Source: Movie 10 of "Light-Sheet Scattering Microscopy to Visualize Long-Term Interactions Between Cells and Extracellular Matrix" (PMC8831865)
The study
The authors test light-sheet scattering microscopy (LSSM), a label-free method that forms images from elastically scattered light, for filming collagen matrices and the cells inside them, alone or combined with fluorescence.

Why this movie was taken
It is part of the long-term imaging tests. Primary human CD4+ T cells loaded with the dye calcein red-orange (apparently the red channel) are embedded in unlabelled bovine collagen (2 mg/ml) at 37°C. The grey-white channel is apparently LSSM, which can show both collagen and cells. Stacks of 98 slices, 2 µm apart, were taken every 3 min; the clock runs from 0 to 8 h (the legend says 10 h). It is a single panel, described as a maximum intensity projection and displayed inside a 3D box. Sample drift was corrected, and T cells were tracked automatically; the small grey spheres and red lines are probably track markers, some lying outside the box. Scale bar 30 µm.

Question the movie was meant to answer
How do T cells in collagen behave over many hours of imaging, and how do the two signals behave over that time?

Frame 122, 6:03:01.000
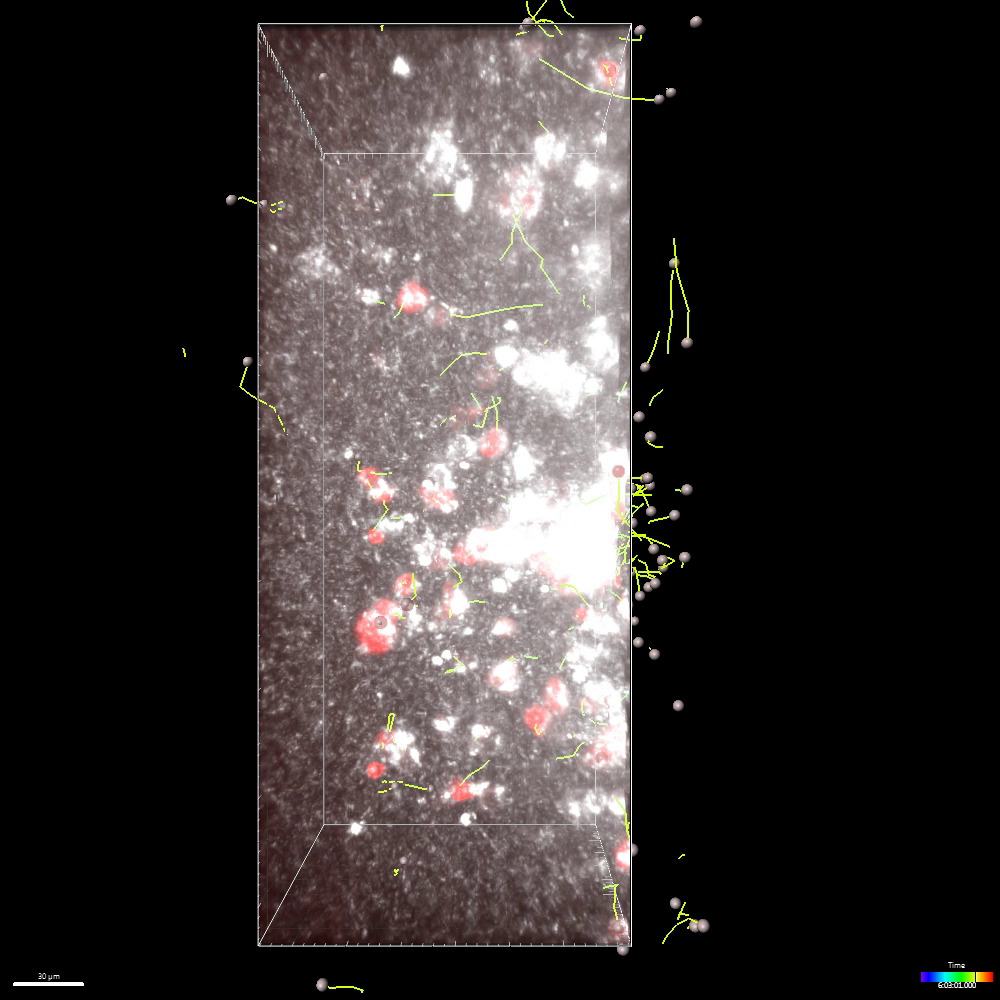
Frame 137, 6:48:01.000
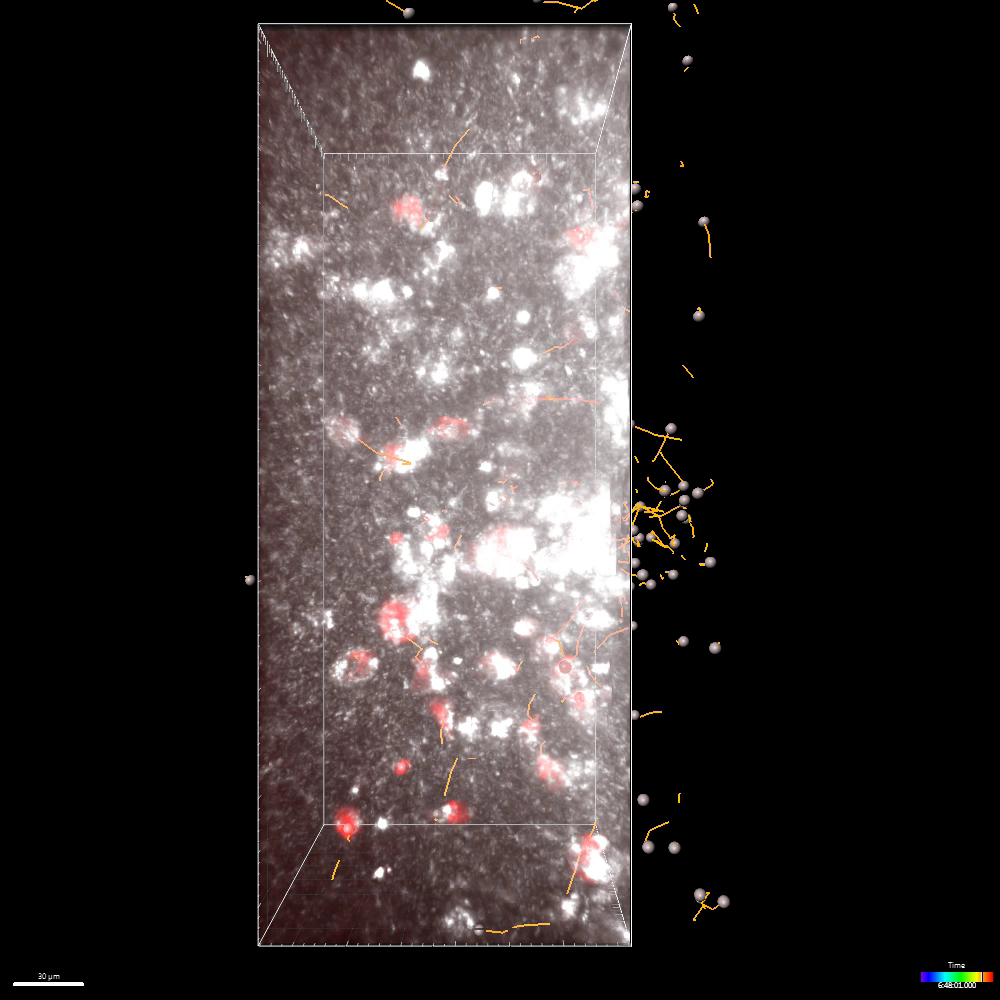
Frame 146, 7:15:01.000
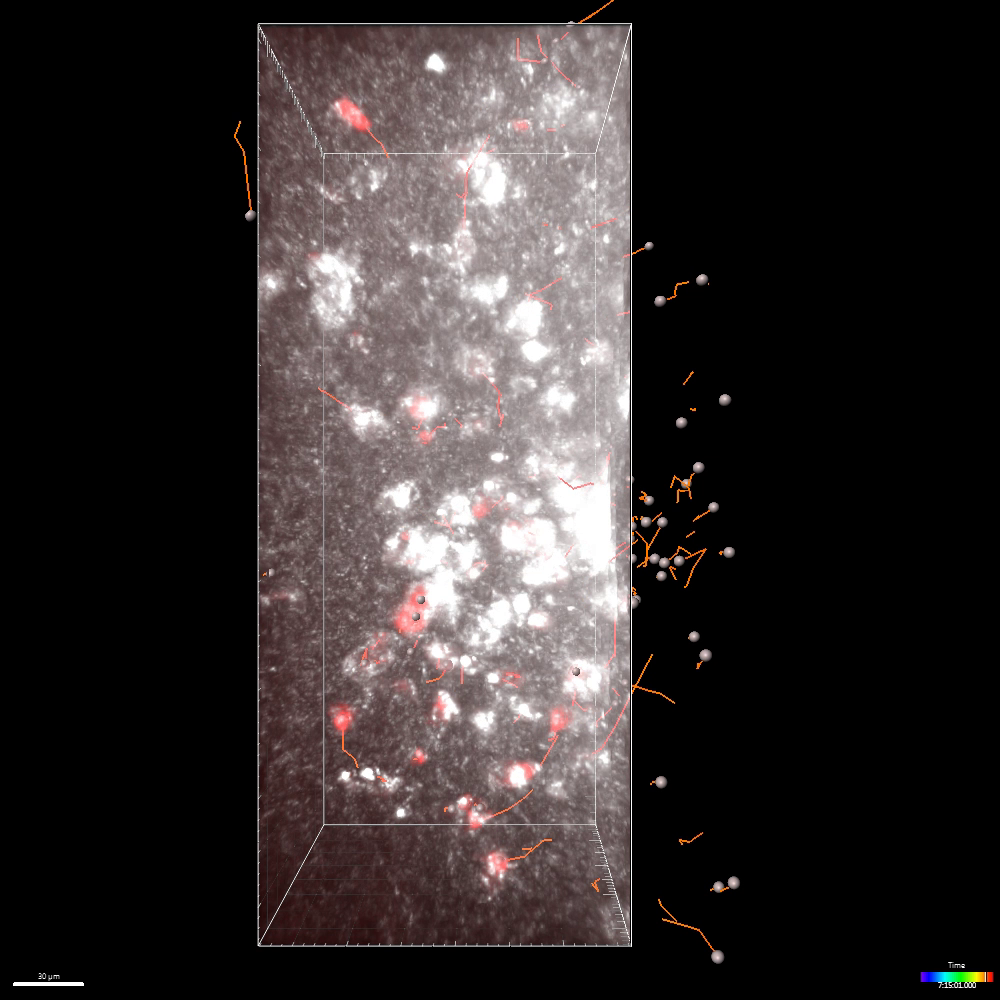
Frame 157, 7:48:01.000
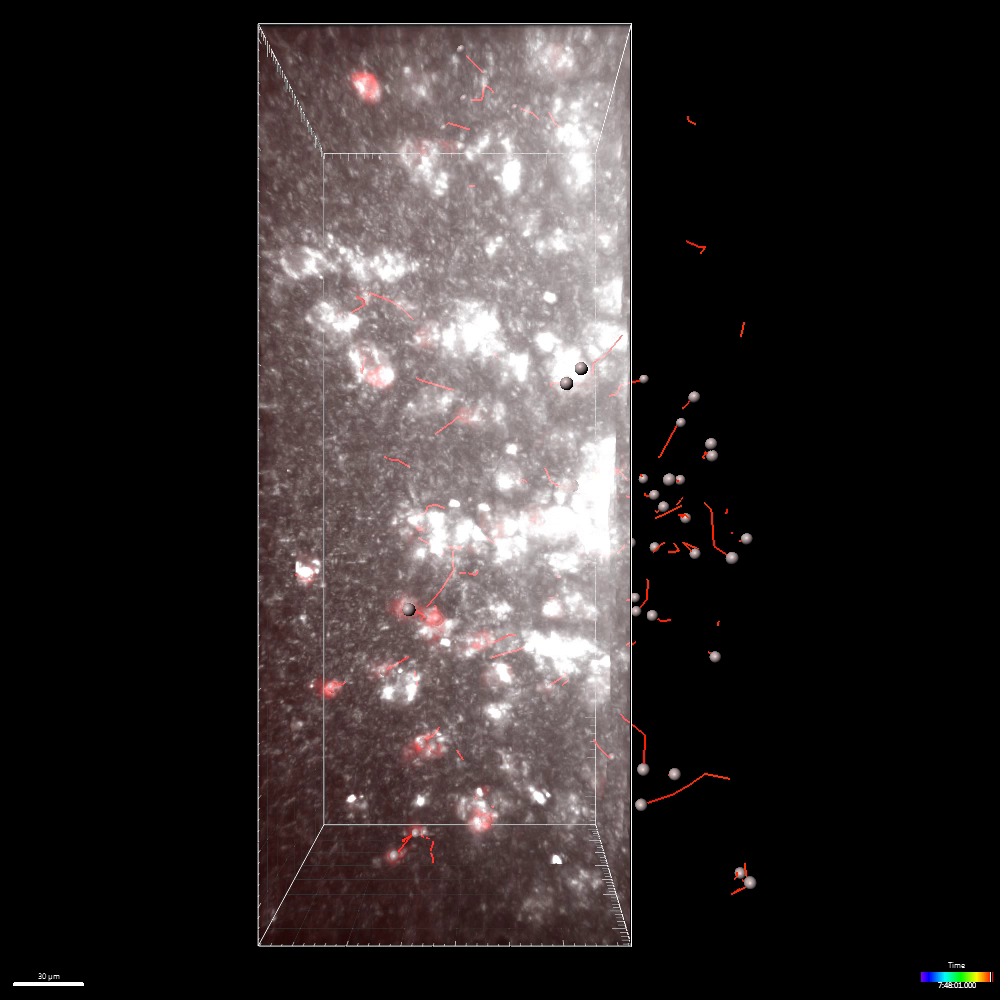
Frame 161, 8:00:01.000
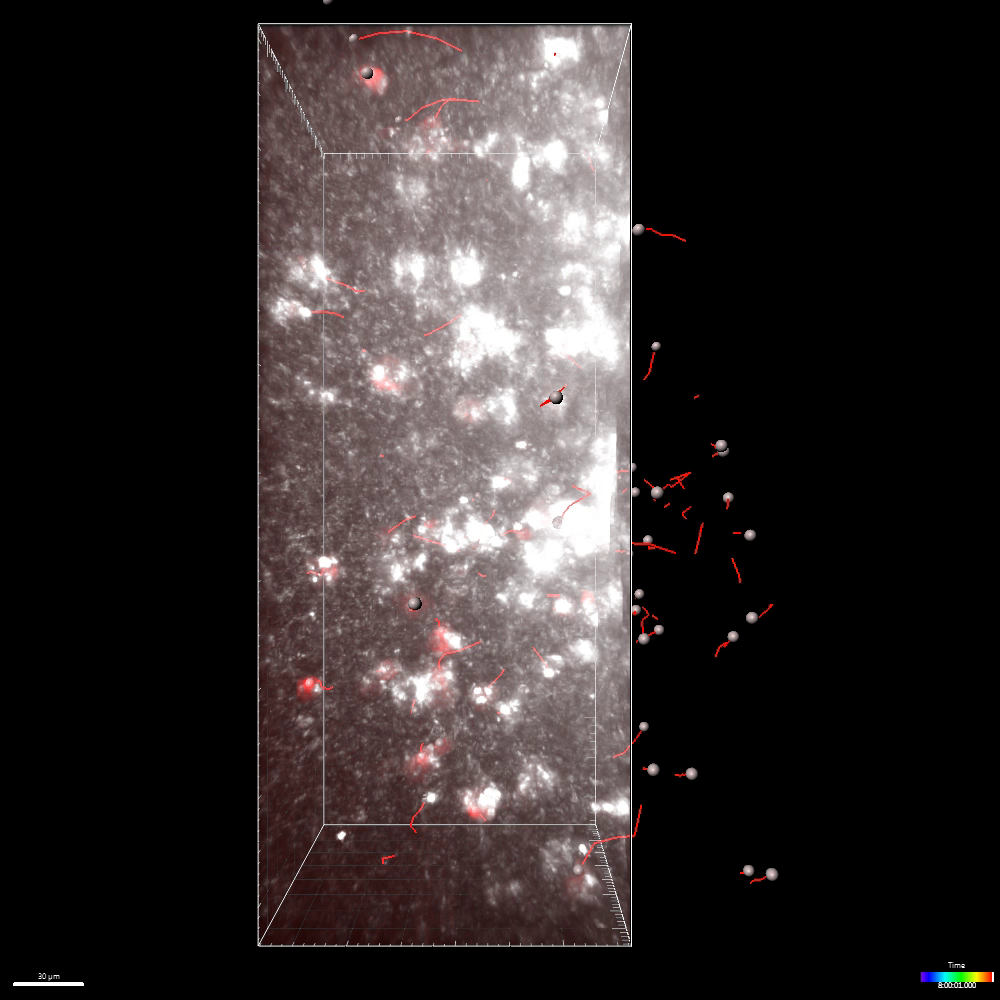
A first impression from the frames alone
Scattering bodies at several heights look stretched along one common axis around 7:45, then rounder by 8:00. Seen: by 7:45 the upper granular arc, a mass above the aggregate, the remaining aggregate and material below it all form sideways bands. They look less banded at 7:18–7:30, and several are rounder again by 8:00. Inference: unrelated cells are unlikely to stretch in parallel by chance. Possible causes are gel strain or motion during the stack, light-sheet streaking, lateral averaging from drift correction, or a real shared mechanical cue. This matters because the notes used the arc's shape change as evidence that dye-poor bodies are alive. A shared cause would remove that example.

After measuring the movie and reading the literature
Sideways bands are chance rows of scattering bodies
Near 7:45 several bright patches in a gel of T cells briefly look like sideways bands, but 80 small specks carried by the gel do not stretch with them and the bands' coincidence is no more than chance would give.

The first reader saw scattering bodies at several heights drawn out sideways near 7:45 and rounder by 8:00, and suspected a shared cause. The raw stacks, drift log and beam axis were not available, so orientation in depth remains untested.

The bands are visible at frames 156-159, most clearly at upper left. As a measurement they are weak. Image-wide horizontal bias reaches z=2.5-3.0, against 2.6 in an earlier ordinary frame, and falls inside the earlier range after detrending. The regions differ in timing: the upper region peaks at 156 and 158, while the gel below is still biased at 161. When the regional traces are shifted against each other, a coincidence as strong as 156-158 arises in 58% or more of shuffles. The observation is partly confirmed: bands yes, a common event no.

A shared deformation should act on everything. Eighty specks carried by the gel show no change at 156-158: 37 of 80 become wider, p=0.86, whereas an artificial 15% stretch widens 74 of 78. Gel texture gives at most 0.3% strain per frame, and speckle size is flat. Dye-filled cells are not widened at 155-156. Gel strain, motion during the stack and drift-correction blur are therefore unlikely.

Some measurements lean the other way. The specks become slightly less wide after 158 (p=0.06), without having widened first. Bright speck E looks flatter at 154-157, where a track line runs beside it. Dye-filled cells rise a little at 157-160 at one threshold, but not at a stricter one.

What makes the bands? Of four inspected, the upper-left one plainly joins from separate bodies and parts again. Upper-centre and aggregate appear to be touching bodies, but are saturated. The lower one stays a single unresolved mass. One body below the upper-left band really is long sideways at 158-159. So neighbours lining up explains one band well, individual shape change contributes, and streaking remains possible on the bright right side. That the bodies are migrating T cells is inferred, and fits the paper's statement that movement continues after the dye bleaches.

For the earlier notes, the arc's change should not be dismissed as a shared artefact. But part of it is joining and parting of bodies, so movement against the still gel is safer evidence of life than shape.

The source paper does not mention banding in text, Figures 2-4 or supplement. Stripes from scatterers in light-sheets are well known. I find nothing new here.

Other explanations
Gel strain: speck shape and texture unchanged; about 1%. Motion within the stack, drift-correction interpolation or averaging: should alter specks in the same frames, 80 specks do not change; gel moves only 0-1 px sideways at 156-158; about 2%. Light-sheet streaks or halos: default one-sided illumination, box brightest at right, so horizontal could be the beam axis (inferred); might thicken the saturated right-hand and aggregate bands, not excluded there, but specks show no streak and the left band has resolved bodies; about 6%. A real shared cue aligning cells without gel strain: onset differs by region and coincidence is at chance level; about 3%.

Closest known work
PMC8831865 (opened; nearest): same movie; says T cells remain mobile after bleaching and shows one T cell changing shape in channels (Fig 3D); does not discuss bands. PMC6376877 (passages opened): scatterers in one-sided light-sheets cast stripes along the beam; same candidate artefact, but here gel specks show no frame-specific change. PMC7669268 (passages opened): cytotoxic T cells swarm in collagen toward tumour targets; no target is described here and no banding there. PMC6789506 (search abstract only): speckle in elastic-scattering light-sheet images. Nothing biological is left as new.

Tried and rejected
Object orientation at fixed threshold: insensitive where saturation merges bodies. First speck list was mostly box lines; nine hand-picked specks gave only four clean bright ones (A, C, E, G; B, D, F touched by cells, H, I faint), so it was replaced by 80 tracked specks with a positive control. First red-cell measure rose to 0.29-0.34 at 158-160; red track lines contaminated it and opening reduced it. Image anisotropy drifts upward from about frame 100 and was detrended. Frames 71 and 129, similarly horizontal by the measure, look ordinary.

